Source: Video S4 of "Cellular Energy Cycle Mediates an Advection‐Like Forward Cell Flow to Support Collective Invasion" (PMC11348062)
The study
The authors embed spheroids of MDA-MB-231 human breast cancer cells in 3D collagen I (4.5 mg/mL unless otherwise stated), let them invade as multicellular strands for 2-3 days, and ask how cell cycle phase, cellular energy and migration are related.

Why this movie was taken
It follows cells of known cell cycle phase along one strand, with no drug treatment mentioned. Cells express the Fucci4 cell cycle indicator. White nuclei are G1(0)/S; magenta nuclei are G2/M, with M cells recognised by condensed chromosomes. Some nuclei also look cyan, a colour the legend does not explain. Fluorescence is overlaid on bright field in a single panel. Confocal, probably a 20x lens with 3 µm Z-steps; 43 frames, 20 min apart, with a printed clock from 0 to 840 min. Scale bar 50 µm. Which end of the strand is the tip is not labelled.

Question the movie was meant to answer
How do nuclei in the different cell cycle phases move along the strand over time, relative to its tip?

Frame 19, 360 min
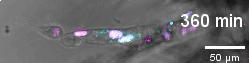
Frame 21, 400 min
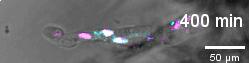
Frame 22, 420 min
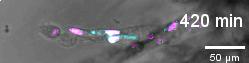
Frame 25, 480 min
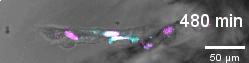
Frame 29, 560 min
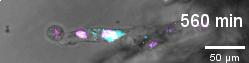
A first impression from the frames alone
A nearly fixed SLBP-only patch suggests nuclei pass each other inside long overlapping cells, without the cells trading places. Seen: SLBP signal with almost no histone signal lies ahead of the G1(0)/S nucleus at 320 min. After the newcomer's nucleus moves ahead, a small SLBP-only patch remains in front of the newcomer (about 360-600 min). From about 400 min it mostly stays within a few micrometres of one place (shifted at 520 min), while nearby nuclei slide 10-20 µm. By 640 min the G1(0)/S-like nucleus again has SLBP-only material on both sides. Inference: if the patch is this cell's cytoplasm, the cell spans about 40 µm or more and its front end stays put while its nucleus moves behind and then beside the newcomer's. The 'exchange of places' and 'return' would then be nuclear shuttling within interleaved cells. That changes the movie's question, because nuclear position relative to the tip need not equal cell rank. The notes treat this signal as cytoplasm but still count nuclear passes as cell passes.

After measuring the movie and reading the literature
The "fixed" patch moves, probably with the newcomer
In one invading strand, a dim dye patch read as the stationary front of a cell whose nucleus had slid back is not stationary and more probably belongs to the newly arrived neighbour, so it is not good evidence that nuclei pass each other while cells stay put.

What cannot be tested comes first. Ownership of this patch needs a membrane label or the raw 3D stack, and neither is available. The case is one patch in one strand.

In this strand a doubly labelled nucleus (the newcomer) passes a G1(0)/S nucleus between about 320 and 380 min and is behind it again by 640 min. The first reader saw a small SLBP-only patch ahead of the newcomer, took it as nearly stationary, and proposed that it is the front of the G1(0)/S cell: nuclei trade places, cells do not.

Seen: the patch is there in 14 of 14 frames from 340 to 600 min. It is not fixed. From 400 to 600 min it ranges over 12.7 µm, and the newcomer's nucleus over 12.3 µm.

Whose is it? During the pass the patch goes forward with the newcomer while the G1(0)/S nucleus goes back: over five frames its position varies by 1.7 µm relative to the newcomer and 12.2 µm relative to the other nucleus. A fixed window that uses no nucleus gives r=0.85 with the newcomer and 0.54 with the other. The patch lies in the newcomer's lane. At 640 min a dim mass leads to the newcomer and a bright one surrounds the G1(0)/S nucleus. In 4 of 4 late frames the newcomer has a dim patch ahead.

Against this: my strongest correlation (0.94) uses a mask ending at the newcomer, and my first check was partly limited by the leader. In nine free frames from 340 to 600 min the tip follows both nuclei equally (0.81 and 0.77), and the tip's bootstrap intervals include zero in that window. The bright path to the newcomer is equal or stronger in 11 of 11 frames, but the margin is small in five and the test favours the nearer nucleus. Patch and G1(0)/S cyan cannot be separated before 340 min.

I therefore hold "the newcomer's cytoplasm" at about 70% and the reader's shuttling at about 17%. Cause and mechanism are untested. The G1(0)/S cell's apparent body moves with its nucleus (r=0.79, 14 frames), but the nucleus also changes place within it, so limited sliding stays possible.

The paper tracks nuclear centers and orders cells by them, so the reader's general caution is fair. Nuclear movement within elongated cells is known from neuroepithelium. This patch adds no evidence that it happens here, and the other movies opened cannot test it.

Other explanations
A. Front of the G1(0)/S cell, with nuclear shuttling (the reader's reading): about 17%.
For: near-continuity at 440-460 min; correlation with the G1 nucleus within frames 18-31; cyan ahead of G1 before the pass.
Against: the patch is not stationary; during the pass it moves opposite to the G1 nucleus (opposite motion alone would not exclude shuttling, since a cell front can move independently of its nucleus, but the proposed stationary front is excluded). G1's measured SLBP body, which leaves the patch out in most frames, moves with its nucleus: r=0.79 with body midpoint, 14 frames; front SD 8.1, rear 8.4, nucleus 7.0 µm. That body is threshold-dependent and may include neighbour signal. Its nucleus does change place within it (SD 4.7 µm, fraction 0.24-0.77), which favours some sliding.

B. Detached fragment or matrix-fixed spot: about 4%.
Against a matrix-fixed spot: patch range 12.7 µm while debris drifts slowly.

C. A fourth cell or its process, squeezed between leader and newcomer: about 8%.
For: the tip abuts the leader in 7 of 18 frames; partial correlation with the leader 0.34-0.53.
Against: no histone nucleus in it; simple correlation with the leader -0.14 to 0.18.

D. Compression or chroma artefact: about 1% for its existence; its outline is soft.

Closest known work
PMC4309187 (opened in passages) is the nearest for the proposed mechanism: nuclei move inside elongated, end-attached neuroepithelial cells during the cell cycle. Same: nuclear position differs from cell position. Differs: anchored neuroepithelium, not invading cancer strands.

PMC11348062 (source, opened in passages): same movie, nuclear centers used as cells.

PMC7538155, PMC2791877 (abstracts only): stochastic nuclear movement in zebrafish retina.
PMC7959543 (abstract only): RNA at protrusions in 3D collective invasion.

What would be new is a test of nuclear rank against cell rank in invading strands; I found none in limited searches (a check mostly irrelevant). This movie does not supply that test, so nothing is left as new.

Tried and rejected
Fixed patch: rejected, its range equals the newcomer's. Mask bias: the tip search I used to answer it turned out to be limited by the leader in 7 of 18 frames, so I repeated it on free frames and with a nucleus-independent window; this weakened my claim. Drift: too small. Leader pushing: no simple correlation, weak partial one. Brightness of patch against G1 cyan: masks not comparable, not relied on. CycleTrak strand, 12 frames: no SLBP, cannot test.

